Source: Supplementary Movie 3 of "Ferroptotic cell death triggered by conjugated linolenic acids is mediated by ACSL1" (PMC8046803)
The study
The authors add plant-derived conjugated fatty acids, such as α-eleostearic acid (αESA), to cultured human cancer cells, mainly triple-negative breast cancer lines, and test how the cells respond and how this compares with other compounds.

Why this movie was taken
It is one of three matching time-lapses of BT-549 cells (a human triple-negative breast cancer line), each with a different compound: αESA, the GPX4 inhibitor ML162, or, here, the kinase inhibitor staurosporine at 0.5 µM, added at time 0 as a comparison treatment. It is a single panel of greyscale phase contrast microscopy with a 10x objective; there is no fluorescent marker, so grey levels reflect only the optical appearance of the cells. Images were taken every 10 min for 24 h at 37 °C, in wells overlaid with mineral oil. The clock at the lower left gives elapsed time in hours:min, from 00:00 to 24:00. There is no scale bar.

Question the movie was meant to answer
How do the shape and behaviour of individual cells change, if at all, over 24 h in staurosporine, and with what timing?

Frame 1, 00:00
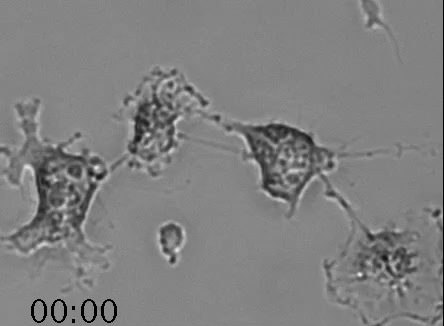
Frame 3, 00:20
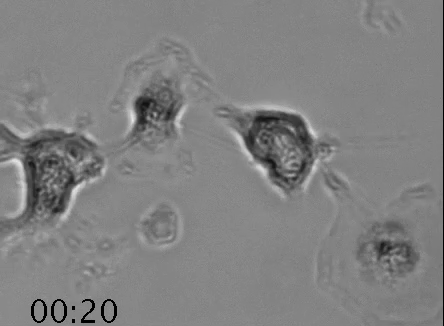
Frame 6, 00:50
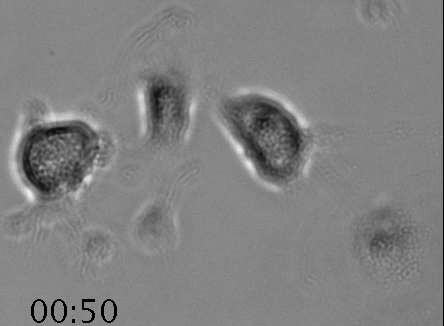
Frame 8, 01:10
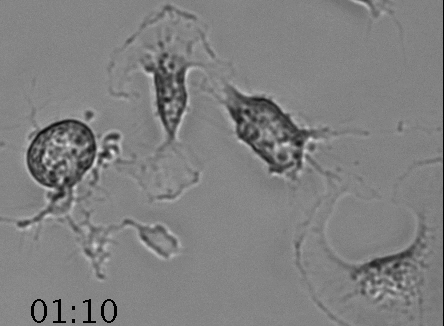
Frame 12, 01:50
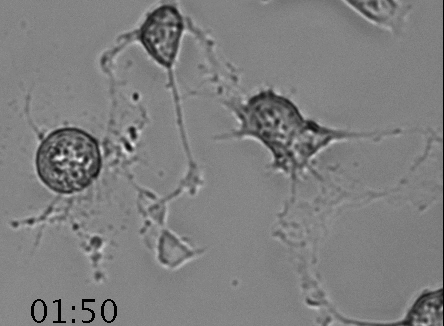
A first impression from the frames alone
A possible cytoplast keeps reshaping for 24 h in a drug dose that kills most nearby whole cells. Seen: the body is much smaller than the cells. It alternates between angular, pointed, oval and round from 01:00 onward, never balloons or breaks up, and is still enclosed at 24:00 after all five main cells have died. A dense satellite granule stays beside it from about 06:10. Known: anucleate cytoplasts can move, and they can also undergo staurosporine-induced apoptosis, so lacking a nucleus should not by itself protect them. Inference: it may lack enough mitochondria or apoptotic machinery to execute death. It could instead be a small nucleated cell or be reshaped passively by strands.

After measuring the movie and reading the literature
Tiny cell fragment crawls on after cells die
In one film of breast cancer cells given the cell-killing drug staurosporine, a single small piece that looks like nucleus-free cytoplasm kept changing shape for 24 hours and was still crawling after the four whole cells followed around it had broken down.

What the movie cannot show comes first. There is no label for DNA, actin, caspase activity or membrane leakage, no vehicle movie and no second staurosporine field. Absence of a nucleus and the cause of survival are therefore untested, and everything below concerns one fragment.

In this field 0.5 uM staurosporine made BT-549 cells retract and round up, and 4 of 4 whole cells followed had broken down by 24:00. One much smaller body did not follow that course. It is separate in the first sharp frame, before any cell has died, and keeps a crisp outline to the end.

The first reader's observation holds, and the body also crawls. After correction for stage jitter it moves 88 px net along a 232 px path between 14:30 and 24:00, whereas two dead neighbours show 4 and 2 px net. Its appearance changes as well: patch correlation falls to 0.48 within an hour, against 0.96-0.97 in two dead cells. Focus, drift and compression do not explain this. It trails beaded fibres, often has a blunt front with granules behind, and briefly forms a crescent.

Some results limit the claim. Its area declines about 16%, and 10 of 84 frames were not segmented. Before about 06:00 strands touch it, so early shape changes may be passive. An inner dot or ring appears at times. Granules are exchanged rather than being one fixed satellite. Lamellae linked to an off-field cell also remain active late on, so the fragment is not uniquely alive.

The best explanation is an anucleate lamellar fragment with a working motor (about 0.70): it is small, mostly smooth when flat and shows no clear nucleus. A tiny nucleated cell is the main rival. The reader's reason, too few mitochondria or too little death machinery, is a guess.

Neither of the 2 other movies contains a comparable free fragment, so repetition and drug specificity cannot be judged. The paper cites this movie only as apoptosis; the supplement and review searches found nothing on it, and Figs 1 and 2 do not show it.

The nearest paper opened says staurosporine releases fish keratocyte fragments without a cell body that sit round or crawl as crescents. What is left as new is a single human cancer cell fragment, active for 24 h beside dying whole cells. It is a new case of a known kind, worth repeating with a DNA label and with prepared cytoplasts and whole cells side by side.

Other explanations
1. Small nucleated cell, non-tumour cell or fragment with a micronucleus, about 0.17. For: compact, inner ring or dot at times. Against: very small, smooth flat interior early, dots move and leave like granules. Deciding test (DNA label) unavailable.
2. Passive towing by strands or medium flow, about 0.05 after 14:30. For: strands touch it from about 01:00 to 06:00, so early shape changes may be partly passive. Against: neighbours static afterwards while it takes a curved path.
3. A dead drifting blister or apoptotic body, about 0.04. Against: present at 00:00, attached by retraction fibres.
4. Contaminating motile organism, about 0.04. No specific evidence; not excluded by phase contrast.
Focus change or stage drift alone: rejected by dead-cell controls.

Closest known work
Nearest opened: PMC5206284, a modelling paper stating that staurosporine treatment gives fully detached lamellipodial fragments lacking a cell body, microtubules and most organelles, which stay round or crawl in a crescent (citing Verkhovsky 1999, original not opened). Same: staurosporine, fragment apparently without a nucleus, round and crescent shapes. Left as new: a human breast cancer cell fragment, 24 h persistence, and breakdown of whole cells beside it. The passages read say motion lasts 'until it runs out of energy'. Here the fragment predates the first frame, so the drug is not shown to have made it.
PMC1978012 (opened, first part): 0.1 uM staurosporine suppresses polarity and locomotion of whole Walker carcinosarcoma cells; opposite direction, but barely adherent cells filmed for 10 min.
PMC12341899 (opened in passages): enucleated Amoeba proteus keep migrating and can remain viable for 12 days; no staurosporine, not mammalian.
PMC7500557 (opened in passages; abstract): fibroblast cytoplasts examined for mechanics 3-5 h after reseeding; no drug survival.
Recalled only, not tested: Jacobson 1994 on staurosporine-induced death of cytoplasts, which would count against a general protection by lacking a nucleus; Graham 2018 on enucleated cell migration. Two guessed ids were not in the open collection.

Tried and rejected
First automatic tracker (local variance) lost the fragment and was discarded. The second run failed on a missing frame index and its reference box lay partly off the top dead cell; both corrected in a check. Stage drift, focus change and duplicated frames as causes: rejected. Late towing by strands: rejected, neighbours static. A single constant satellite granule: rejected. Absolute size: only a rough bound. Staurosporine making the fragment: untestable, it is present at time 0. Small-body segmentation in all three movies: finds the fragment at six of seven sampled frames of the main movie (missed at frame 40), mostly parts of spread cells in the aESA movie, nothing in the ML162 movie; so its negative is weak and rests also on the frame sheets.

